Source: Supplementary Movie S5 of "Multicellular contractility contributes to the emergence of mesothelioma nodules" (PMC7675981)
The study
The authors grow human mesothelioma cell lines at high density, follow their collective behaviour by long-term live imaging, test drugs that interfere with myosin II activity, and build a computer model of a cell layer.

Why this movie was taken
It looks at the cells together with the material they sit on. SPC111 human mesothelioma cells were seeded on a Matrigel (extracellular matrix gel) substrate with fluorescent latex beads (0.5 µm) mixed in; no drug treatment is mentioned. The same field is shown twice: phase contrast on the left (cells), epifluorescence on the right (beads, marking the gel; the cells are not described as labelled). The printed clock runs from 0 to 46 h over 142 frames, roughly 20 min per frame if evenly spaced. Scale bar 100 µm. The main text cites this movie beside an experiment with another line (VMC20) on collagen-I; the movie's own legend says SPC111 on Matrigel.

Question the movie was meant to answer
How do the cells and the bead-labelled gel change over time, and does the distribution of beads change in relation to the cells?

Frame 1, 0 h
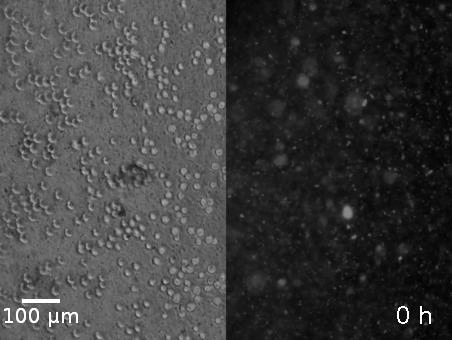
The system is a mechanical partnership between SPC111 mesothelioma cells and the soft matrix beneath them. Matrigel is rich in laminin and collagen IV, which cells generally grip through integrins. Those adhesions connect to actin, and myosin II pulling on actin passes force to neighbouring cells and into the gel. A soft gel can yield to that force, so cells may gather by crawling over it, by dragging it with them, or both. The 0.5 µm beads are passive tracers that should move with gel that is pulled or compacted, although cells might also pick up or engulf beads, which would mimic gel accumulation.

At 0 h the cells appear freshly seeded and not yet mechanically engaged. Nearly all are round and refractile, without visible protrusions, and lie singly or in loose chains and small groups with bare gel between them. The larger of two dark clumps is probably a cell aggregate carried over from seeding; the smaller coincides with the brightest fluorescent spot, so it is probably a bead clump or fluorescent debris. The beads are scattered throughout the gel as fine points, while the larger hazy spots are probably beads or bead clumps out of focus. Bead signal is no brighter under cells than between them, so this is the baseline: any later match between beads and cells would have to develop during the movie. It also shows that separate cells have no obvious fluorescence of their own.

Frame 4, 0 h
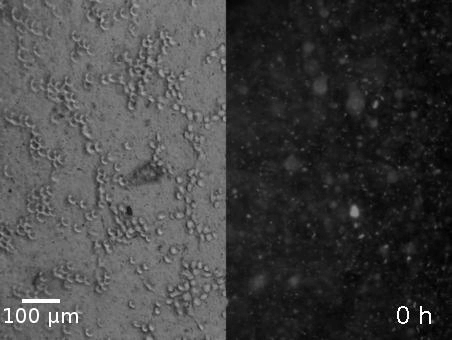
The SPC111 cells have already begun to pull themselves into a network, within the first hour on the clock. Scattered cells have drawn into chains and compact clusters, widening the bare gel between them, and some now have tapered bodies or thin processes. The dark aggregate has become a wedge with a strand of cells at one corner, which suggests that it is under tension. Integrin grip, actomyosin pulling and new cell-cell contacts could together produce this gathering while most cells are still fairly round.

The gel probably yields early. Beads across the whole field shift about 16-30 µm toward the same edge, and most cells move about as far, so cells and gel largely travel together. A shift this even could be mostly stage drift. Against that, upper beads also move down by about 8 µm while lower ones near the edge rise by about 4 µm, a convergence that drift alone cannot produce. Individual cells differ from nearby beads by roughly 10 µm, which is the part best explained by crawling or cell-cell pulling. Beads are not yet clearly enriched beneath clusters, so gel displacement is better supported than local compaction or bead uptake.

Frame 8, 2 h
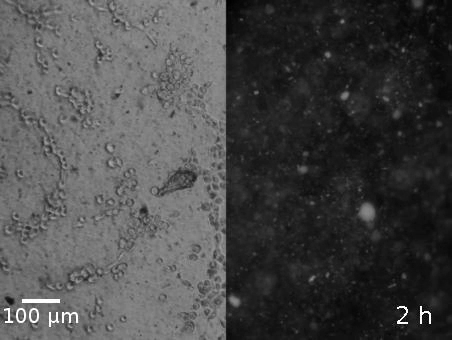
The SPC111 cells are tightening their network, and the soft gel is probably being carried with them. Cells have drawn into denser clusters and strands with wider bare gel between them. Thin processes now bridge some groups, consistent with adhesive, actomyosin-driven tension. The wedge has travelled about 85 µm and parted from most of the cells at its narrow end.

The gel moves in the same direction but unevenly: beads shift about 30 µm on the far side and 50-60 µm near the edge the cells are heading for, and upper beads move downward while lower ones near that edge rise slightly. This gradient and convergence argue against pure stage drift and suggest a stronger pull from beyond the field. Many cells outrun the gel, moving roughly 60 µm where neighbouring beads move about 40 µm, and the upper cluster and the wedge are among the fastest. Crawling or cell-cell pulling therefore adds to passive transport. Beads still show no convincing enrichment under cells; a focus change partway through makes brightness and cell flatness unreliable.

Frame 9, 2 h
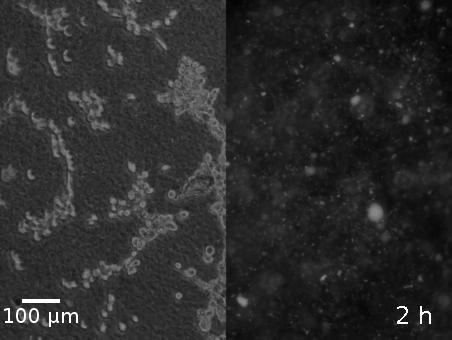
The SPC111 network is contracting toward a cell-rich band at one edge, and the gel is probably being strained with it. In under an hour the scattered cells along that edge have condensed into a nearly continuous strand. The large upper cluster now joins this strand, and the wedge has moved about 45 µm to reach it.

The beads make the case for gel transport stronger. All shift toward the band, but by roughly 20 µm on the far side and 30 µm or more near it. Upper beads also move downward, while most lower ones do not. Drift could supply the shared part, but not these differences, which fit a sheet pulled toward a contracting region, probably by actomyosin acting through adhesions. Cells in the interior chains move about as far as nearby beads, so many are probably being carried.

Bead signal is now about a fifth brighter under cells than between them, a first weak overlap, but too diffuse to tell gathered gel from beads on cells. The phase contrast changed abruptly, so the apparent flattening of cells and paling of the wedge cannot be trusted.

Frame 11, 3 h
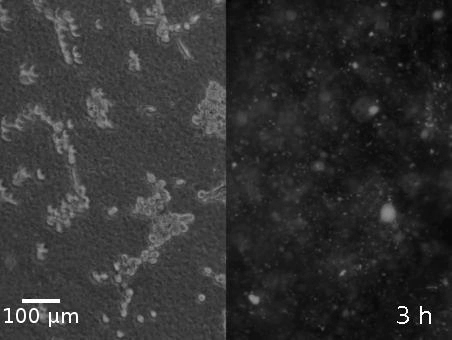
The SPC111 network is contracting on two scales: individual groups are compacting while the whole sheet keeps being pulled toward the edge band, which has now left the field. The lower strand has shortened from roughly 340 to 310 µm, its trailing end catching up with its leading cluster, and a loose upper group has rounded into a compact one. Thin cell bridges persist, probably passing actomyosin tension between groups.

The gel is still being carried, unevenly: beads shift about 25-30 µm on the far side and up to about 75 µm near the band. Upper beads move downward while several central and lower ones move slightly upward, a convergence that uniform drift cannot produce. The large upper cluster moves about as far and in the same direction as the beads around it, so it is probably carried by, or anchored to, the gel. The wedge's narrow end moves about 75 µm against roughly 50 µm for its neighbouring beads, so active movement or slippage adds to transport there, unless those beads lie deeper. Bead signal is close to a third brighter under cells than between them, a modest overlap that could be gathered gel or beads attached to cells.

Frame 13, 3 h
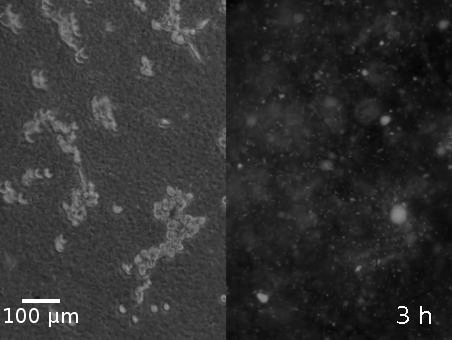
The SPC111 groups are reeling in their loose ends while the gel beneath them keeps flowing toward the contracting region beyond the field. In the lower strand, the trailing cells advance about 80 µm but the leading tip only about 30 µm, so the strand shortens and thickens. The free arm of the arched chain folds inward too, and a neighbouring single cell joins the strand's upper lobe. This fits actomyosin shortening transmitted through cell-cell contacts.

The beads help separate the motions. The strand's core moves about as far as its embedded bead clump, roughly 30 µm, whereas its trailing cells move about twice as far as the nearby beads, so they probably crawl or are pulled across the gel. Below them, a few round, apparently unconnected cells shift about 40 µm together with similar spacing, as do the beads around them, suggesting mainly passive transport. Upper beads still descend while some lower beads rise, supporting convergence. Bead signal is about a third brighter under cells than between them; faint bead streaks near the strand could be early gel alignment, but whether gel is being compacted remains open.

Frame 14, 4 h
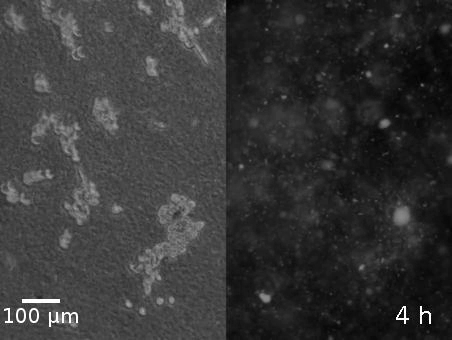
The lower SPC111 strand is now acting as a contraction centre of its own, while the pull from beyond the field appears to weaken. Its leading tip has stopped advancing. Its upper lobe sinks about 20 µm as its trailing end rises about 25-30 µm, shortening the strand by roughly 15%, and the neighbouring single cell has reached its flank. Cells along the strand also pack more closely, consistent with actomyosin tension shared through cell-cell contacts.

The gel keeps moving, but less. Most trackable beads move only 5-15 µm, and even allowing for the shorter interval the flow has roughly halved; beads above the strand still descend. The separate round cells below move about 25 µm toward the strand while largely keeping their spacing, but the beads around them move only about 10 µm and hardly inward. These cells therefore probably crawl or are pulled toward the strand, in addition to being carried. The strand's flank cell also outpaces the nearest bead. Bead signal under cells is now about 1.4 times that between them, so a modest overlap is building around the strand and other groups, though uptake or attached beads could contribute.

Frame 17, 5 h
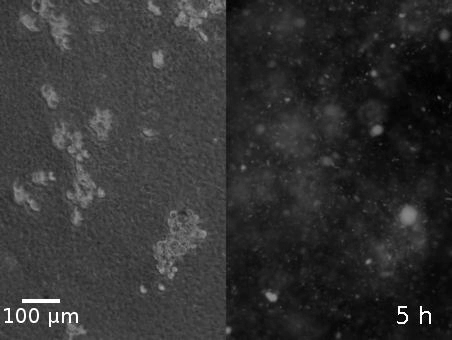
The SPC111 network is now breaking up into several local contraction centres. The lower strand is rounding into a cluster, its length down by about a third. Its trailing end rises steadily and its tail takes up two of the separate round cells. A second centre forms around the thin bridge between the arched chain and the group below it: the two masses close on each other, and single cells approach from the side and below. Actomyosin tension through cell-cell contacts probably drives both.

The gel is drawn in unevenly. Around both centres most beads converge by about 6 µm beyond the shared shift, shrinking the gel area there by roughly 10%, which drift cannot do. Near the strand, cells on the flank travel about 75 µm but neighbouring beads only 20-40 µm, so crawling or slippage also matters. Where gel near the field edge lies between separating pulls, it stretches by about a quarter in area and its bead signal falls, so contraction in one place probably thins or tears gel in another. Bead patches now overlap the compact strand and signal under cells is about 1.6 times that between them, visible enrichment that gel gathering, uptake or out-of-focus beads could produce.

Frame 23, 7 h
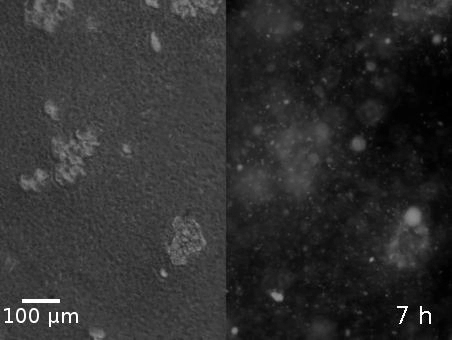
The SPC111 network is resolving into separate compact aggregates. The lower strand has become a smooth-edged cluster, absorbing one of its two satellite cells, while the arched chain, the group below and the rounded group to the upper side have merged. Neighbouring fragments on the flank and at the upper edge have also coalesced. This suits cell-cell adhesion and actomyosin tension minimising exposed edge.

Bead signal now clearly matches the cells: from between 5 and 6 h a bright rim with a dimmer centre lies on the lower cluster, and haze overlies the merged group, so signal under cells reaches about twice that between them. Gel or beads are probably gathered at the margin, though bead uptake, focus or autofluorescence from piled-up cells remain possible.

Gel transport has become local. Beads around both clusters converge, shrinking the surrounding gel area by a further 10% or so. Some upper beads now move about 20 µm toward the upper cluster while those nearer the lower cluster move toward it, and the gel between them darkens into a bead-poor zone, probably stretched thin or torn. The remaining satellite moves about 70 µm against 10-15 µm for nearby beads, favouring crawling or cell-cell pulling. The bright spot beside the lone cell travels with it past a nearly stationary neighbour, so it is probably cell-attached.

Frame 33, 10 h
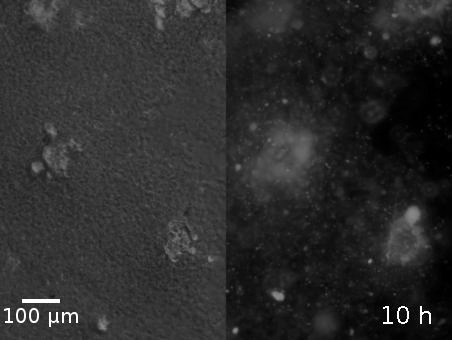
The SPC111 aggregates are recruiting their remaining neighbours and compacting, with little large-scale gel flow. The lone cell reaches the merged group by about 8 h and its flanking cells fold in. The single cell above stretches toward the group, then rounds up at its edge. Another elongated cell climbs about 60 µm to join the upper cells. Meanwhile several sharp beads near the merged group and lower cluster move under 10 µm, so crawling and cell-cell pulling, probably powered by actomyosin, now dominate.

The lower cluster narrows by roughly a fifth and takes in its satellite, but one cell separates from its flank early on, so cohesion is not absolute.

Bead signal consolidates into a halo with a dim centre at the merged group, resembling the lower cluster. Its brightest side is where the lone cell brought its fluorescent spot. With nearby beads almost still, cell-carried or engulfed beads may explain part of this enrichment, alongside gel compacted beneath the cells.

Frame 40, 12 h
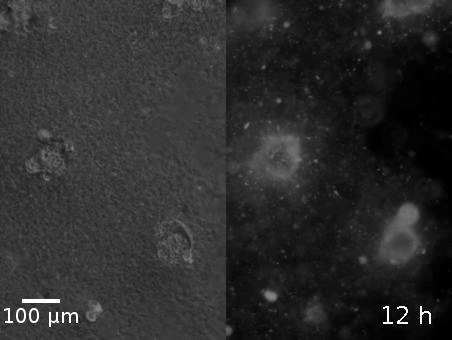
The SPC111 aggregates are consolidating and recovering strays rather than dragging large areas of gel. The cell that had left the lower cluster's flank returns by about 11 h and stays attached, so that detachment was temporary; renewed adhesion and actomyosin pulling probably drew it back. The merged group tucks in slightly, and the short chain beside the upper cluster folds into it. Cells at the opposite upper corner move about 40-50 µm relative to beads, steadily at roughly 10 µm every 20 min, so they are actively crawling or being reeled in.

Most sharp beads shift together by 15-20 µm. About 7 µm of this is one sudden step at the start, together with a focus change, and reflects the stage rather than the gel; the rest is slow and could be drift or shared gel movement. The gel immediately around the lower cluster does converge, losing about a tenth of its area. A small isolated cell group rises about 30 µm with its own fluorescent haze while nearby beads do not rise, favouring cell-attached or engulfed beads, or autofluorescence.

The merged group's halo tightens into a ring. The early focus change exaggerates this, but narrowing continues afterwards, supporting enrichment at its margin. A smooth arc sharpening along the lower cluster's flank could be a fold of gel, or a stretched cell edge.

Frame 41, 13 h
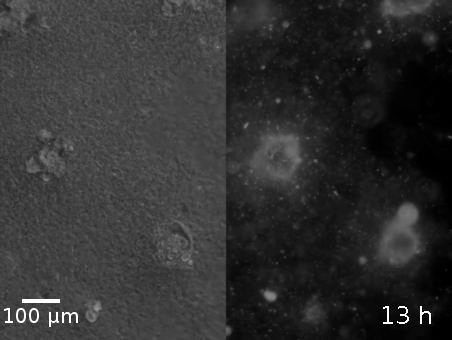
The SPC111 aggregates and the gel beneath them change little in the 20 min since the last view. Sharp beads move about 1 µm, the merged group keeps its outline, and its bead halo neither tightens nor spreads. This is slow motion sampled briefly rather than a stop: the shared bead shift had already been slowing over the past two hours. Some cells are plainly still moving, because a small cell near the upper corner is drawn about 15-20 µm further toward its neighbours while beads there hardly shift. Cells are therefore probably still pulling, with aggregates and gel yielding only slowly. The halo's persistence does not say whether the beads sit in compacted gel or on or inside cells.

Small rounded cells or blebs stand out more clearly at the lower cluster's flank, but a focus shift makes this uncertain.

The fine phase texture, probably the gel surface, fades where beads are sparse beyond the merged group. This match, already present at 12 h, may mark gel thinned or torn by the earlier pulling, or gel at another depth.

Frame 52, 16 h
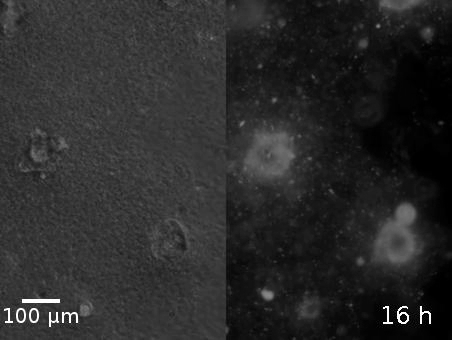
The SPC111 aggregates keep compacting and drawing in their margins. Cells in the upper corner steadily withdraw an extension by roughly 70-80 µm, the small doublet at the lower edge gathers into one rounded clump, and the lower cluster loses the small cells or blebs along its flank. Shared actomyosin tension through cell-cell contacts probably drives this, although focus affects the fine cell outlines.

The gel still yields locally, at only a few micrometres per hour. Beads beside the upper cluster rise about 15-20 µm toward it, while most others rise under 5 µm, so drift alone cannot explain the pull. Most beads also shift sideways by 5-14 µm, furthest on the side away from the merged group and nearest its level, while the merged group and its halo move roughly 20 µm the same way, suggesting slippage, crawling or beads carried with the cells.

Both main haloes brighten and the merged group's dim centre fills partly. This suggests continued enrichment, but focus, bead uptake and autofluorescence remain alternatives to gel compaction.

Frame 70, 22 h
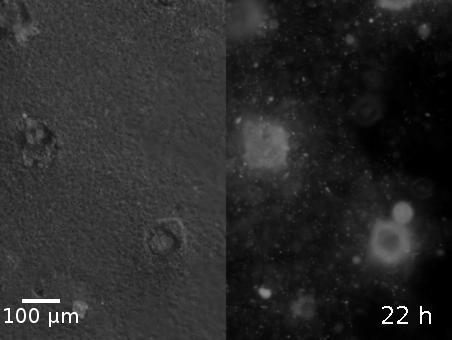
The SPC111 aggregates keep tightening and the gel between them still converges, slowly. The merged group pulls in one side arm by about 18 h and the other by about 22 h, and moves roughly 20-25 µm toward the upper edge. Beads below and beside it rise about 14-17 µm while those above it rise only about 7 µm and those between the aggregates shift about 15 µm toward it, so the gel around it loses roughly a tenth of its area. Part of the group's movement is therefore shared with its gel, and slippage or crawling adds the rest. Its bead halo becomes a compact patch with almost no dim centre. Continued gathering beneath the cells could do this, as could uptake or cell rounding; nearby sharp beads argue against a large focus change.

The gel around the lower cluster contracts by about as much. The cluster rounds up and draws away from the arc along its flank, which moves little relative to the beads and could be a gel fold or rim, or an outer edge of the aggregate. Its bead ring shifts with the cells and becomes more even, but keeps a dim centre, so enrichment there remains marginal.

The upper-corner cells extend again by about 40-50 µm from around 19 h, so their withdrawal was reversible.

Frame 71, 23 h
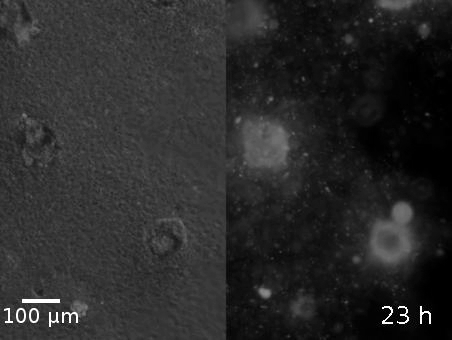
The SPC111 aggregates and the surrounding gel barely change over these 20 min. Sharp beads move about 1 µm, and neither the merged group's compact bead patch nor the lower cluster's ring clearly tightens or spreads. That is about what the slow movement of the preceding hours would give in so short a time, so it does not show that pulling has stopped or that tension and gel resistance have come into balance. Within the merged group, cell outlines change slightly while the margin stays put, as do those of the upper-corner cells. This suggests local shape change, though focus may contribute.

The beads gathered earlier stay gathered, held perhaps by compacted gel, sustained tension or uptake into cells. The smooth, evenly bright disc beside the lower ring is probably one out-of-focus bead clump, so it should not count as gel enrichment.

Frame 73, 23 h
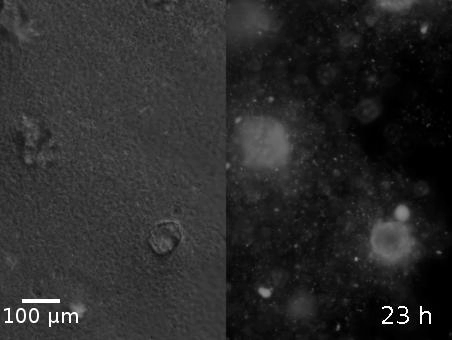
The SPC111 aggregates and gel show no clear mechanical change in under an hour. Identifiable bead features keep their positions to within a few micrometres, and the aggregates stay in place. An abrupt focus change accounts for most of the difference: some beads sharpen while others blur, so the merged group's softer bead patch and apparently broken cell outlines are not evidence of dispersal.

The new focal plane does show depth. The disc beside the lower cluster shrinks into a smaller, brighter spot, supporting its reading as a defocused bead clump. The lower cluster keeps a bead ring with a dim centre in both planes, so its marginal enrichment is not simply a product of one focus setting. Beads could form a shell of gathered gel around the cells, or sit on or inside its outer cells.

The arc along its flank now looks like part of a nearly closed contour, so it could be a gel rim around the cluster or the aggregate's own edge.

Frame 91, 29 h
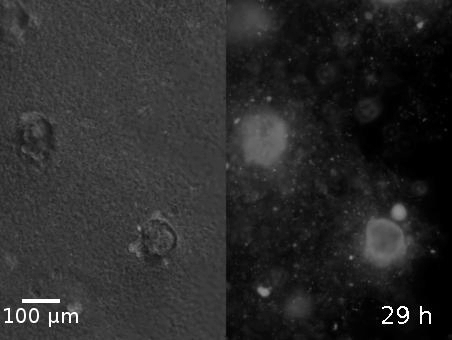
The SPC111 aggregates keep pulling, and now the lower cluster and its gel move almost as one. From about 25 h, the cluster and beads on both sides of it travel steadily about 13-15 µm to the merged group's side. Beads on the near side of the merged group shift only about 5 µm, and one above it stays still. This gradient argues against stage drift alone and fits gel shortening between the aggregates, or a pull from beyond the field. Beads beside the upper cluster move about 15 µm toward it, so that hidden aggregate is pulling its own gel as well. The merged group rises about 11 µm and its ragged edge rounds up, probably through shared actomyosin tension.

From about 27 h, small bright bodies emerge along the lower cluster's flank and upper margin while nearby beads stay sharp, so focus alone is unlikely. They may be cells leaving, blebs or extruded dying cells. They lie outside the bead ring without matching fluorescence, which weakens autofluorescence common to all cells as its source and suits beads held around the main body, although uptake by its outer cells remains possible.

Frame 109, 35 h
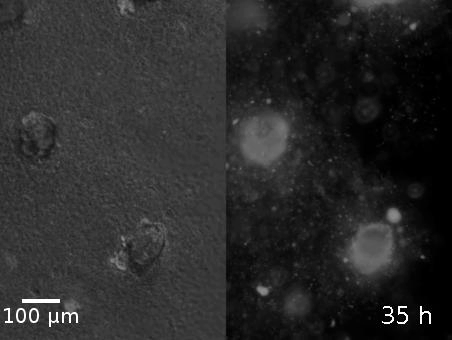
The lower SPC111 cluster is now travelling as a unit, slowly at first and faster from about 32 h, and soft gel moves with it. It covers about 40 µm, the beads behind it about 30 µm and those just ahead only 8-15 µm, while the distant bead clump and the gel around the merged group barely move. This gradient argues against drift and suggests that the cluster pushes or pulls gel, with some slippage. The movement is not confined to this cluster: beads beside the upper cluster, several hundred micrometres away, shift about 24 µm the same way, and the upper cluster edges back into view in that direction. Both aggregates may be carrying their gel, or a shared pull or release from beyond the field may be moving this whole side. A bead below rises as the disc above descends, so gel still converges on the lower cluster.

The bead ring thickens on its leading side, which could mean gel compacting ahead, or cluster tilt. The small bright bodies persist on that side and travel along, so they are not simply departing; they could be leading cells, blebs or debris.

The merged group stays put while tucking in its ragged lower end. The lower cluster closes on it by only about 12 µm, so most of its travel is not directed at that neighbour.

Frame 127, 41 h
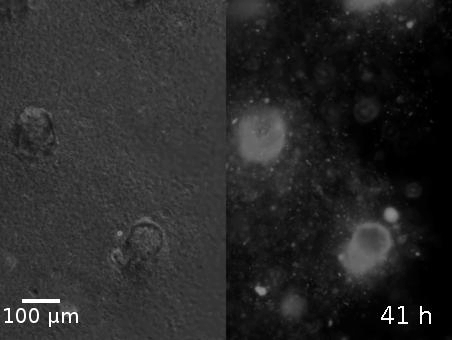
The lower SPC111 cluster slows and stops by about 37 h and reshapes in place, its main body rounding up while bead-rich material spreads from its former leading side. The gel does not stop everywhere. Beads around the lower cluster and beside the upper one shift a further 12-16 µm, while those around the merged group and on the far side move only about 3-6 µm. A difference this large cannot be drift and suggests that this side of the field is still being pulled, perhaps by the upper cluster. The merged group moves about 10 µm upward and away, further than its nearby beads. Actomyosin tension and cell-cell adhesion probably drive the rounding.

The bead patch becomes a ring around a dim centre with a broad lobe beside it. The lobe lengthens by about 15-20 µm, mostly by 37-38 h, and stays out. It could be gel gathered beneath leading cells, bead-carrying cells moving outward, or a cluster tilting off its bead-coated base. Ring and lobe brightness alone cannot measure compaction.

Most of the small bright bodies now overlap the lobe's edge, so bead uptake or autofluorescence in these cells cannot be ruled out. One round body remains separate.

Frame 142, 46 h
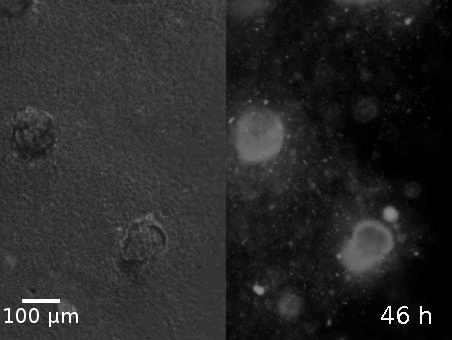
The SPC111 aggregates end the movie still contracting, but mostly within themselves. By about 43-44 h the lower cluster has taken the curled bright body on its flank into a broader, continuous outline, while one small round body remains outside. The end of its bead-rich lobe draws back by only about 5 µm and the ring's dim centre becomes less distinct. This suits loosely attached cells folding back in through adhesion and actomyosin tension, although cluster tilt could contribute. The merged group rounds its ragged lower edge, and its bead patch stays compact.

The gel is nearly still around the lower cluster, where most beads shift under 5 µm. Beads between the aggregates move about 7 µm toward the merged group, around which most beads still converge slightly. The upper cluster retreats out of view and beads near it move about 10 µm the same way, so local transport continues at both.

Over 46 h, scattered beads have become concentrated at aggregates after visible gel displacement. Matrix gathering probably contributes, but bead uptake or cell-attached beads remain possible, and brightness cannot measure gel density.

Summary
SPC111 cells and soft Matrigel act as a coupled mechanical system. Cells probably grip the gel through integrins, pull with actomyosin and share tension through cell-cell contacts, while the yielding gel carries some of them along. At 0 h, round, mostly separate cells lay on gel with scattered beads. Within the first hour they drew into chains, and by 2-3 h these were strands and clusters joined by thin bridges. Gel flow peaked then, at roughly 60-80 µm/h toward one edge, faster near that edge and converging from above and below, so drift alone cannot explain it. From 4-5 h local contraction centres took over, the gel around them shrinking while gel between separating pulls stretched and lost beads. By 7 h separate aggregates had formed with bead signal around them. Strays were then recruited, mainly by crawling or cell-cell pulling. Gel flow slowed to about 3 µm/h at 13-16 h and about 1 µm/h after 23 h, without a clear stop. Between 29 and 35 h the lower cluster travelled about 40 µm, with gel on that side moving too. By 46 h compact, bead-rich aggregates stood in largely cell-free gel.

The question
The movie answers this partly. It clearly shows dispersed cells becoming compact aggregates, and bead signal changing from a scatter unrelated to cells (0 h) to enrichment at aggregates. Signal under cells was no higher than elsewhere at 0 h, about 1.2 times background at 2 h, 1.6 at 5 h and 2 at 7 h; a rim on the lower cluster is visible from 5-6 h, haloes at 12 h, a filled patch and a ring at 23 h, and both aggregates are still enriched at 46 h. Converging bead motion shows that gel moves with the cells: gel area around each aggregate shrank by roughly 10% at 4-5 h, again at 5-7 h and again at 16-22 h. Gel gathering therefore probably contributes. It does not show how much the gel compacted inside the aggregates, because bead uptake, cell-attached beads and out-of-focus light could add signal. Autofluorescence of single cells is unlikely, since dispersed cells gave no excess signal, but thick aggregates could differ. Without a drug treatment, myosin II's role is untested here; in A431 carcinoma cells on Matrigel, blebbistatin or a ROCK inhibitor slows similar patterning (PMC6834294).

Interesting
1. Neighbouring aggregates hold beads differently: the merged group's ring (12 h) fills in by 23 h, while the lower cluster keeps a dim centre. Beads could form a gel shell in one and spread beneath or inside cells in the other. The pattern is fairly certain, its cause is not. Confocal stacks with labelled membranes and labelled laminin or collagen IV would tell.

2. Gel between the upper and lower aggregates appears to stretch until it thins or tears. Between 3 and 7 h beads there moved apart, by about a quarter in area at 4-5 h alone, and the bead signal fell to near background by 9 h; the zone persists to 46 h with smoother phase texture. Models of cells on Matrigel propose such tearing (PMC6834294). Confidence is good for the stretching and moderate for thinning, since gel height or uneven illumination could contribute. Gel-thickness imaging and a cell-free control would test it.

3. Gel flow slows more than twentyfold over the first day although cells keep reshaping, then picks up locally at 32-35 h. Compacted gel may resist further pulling, tearing may disconnect the aggregates, or myosin activity may fall. Confidence is high for the slowing, low for the cause. Traction mapping with a myosin reporter, and cutting the gel between aggregates, could separate these.

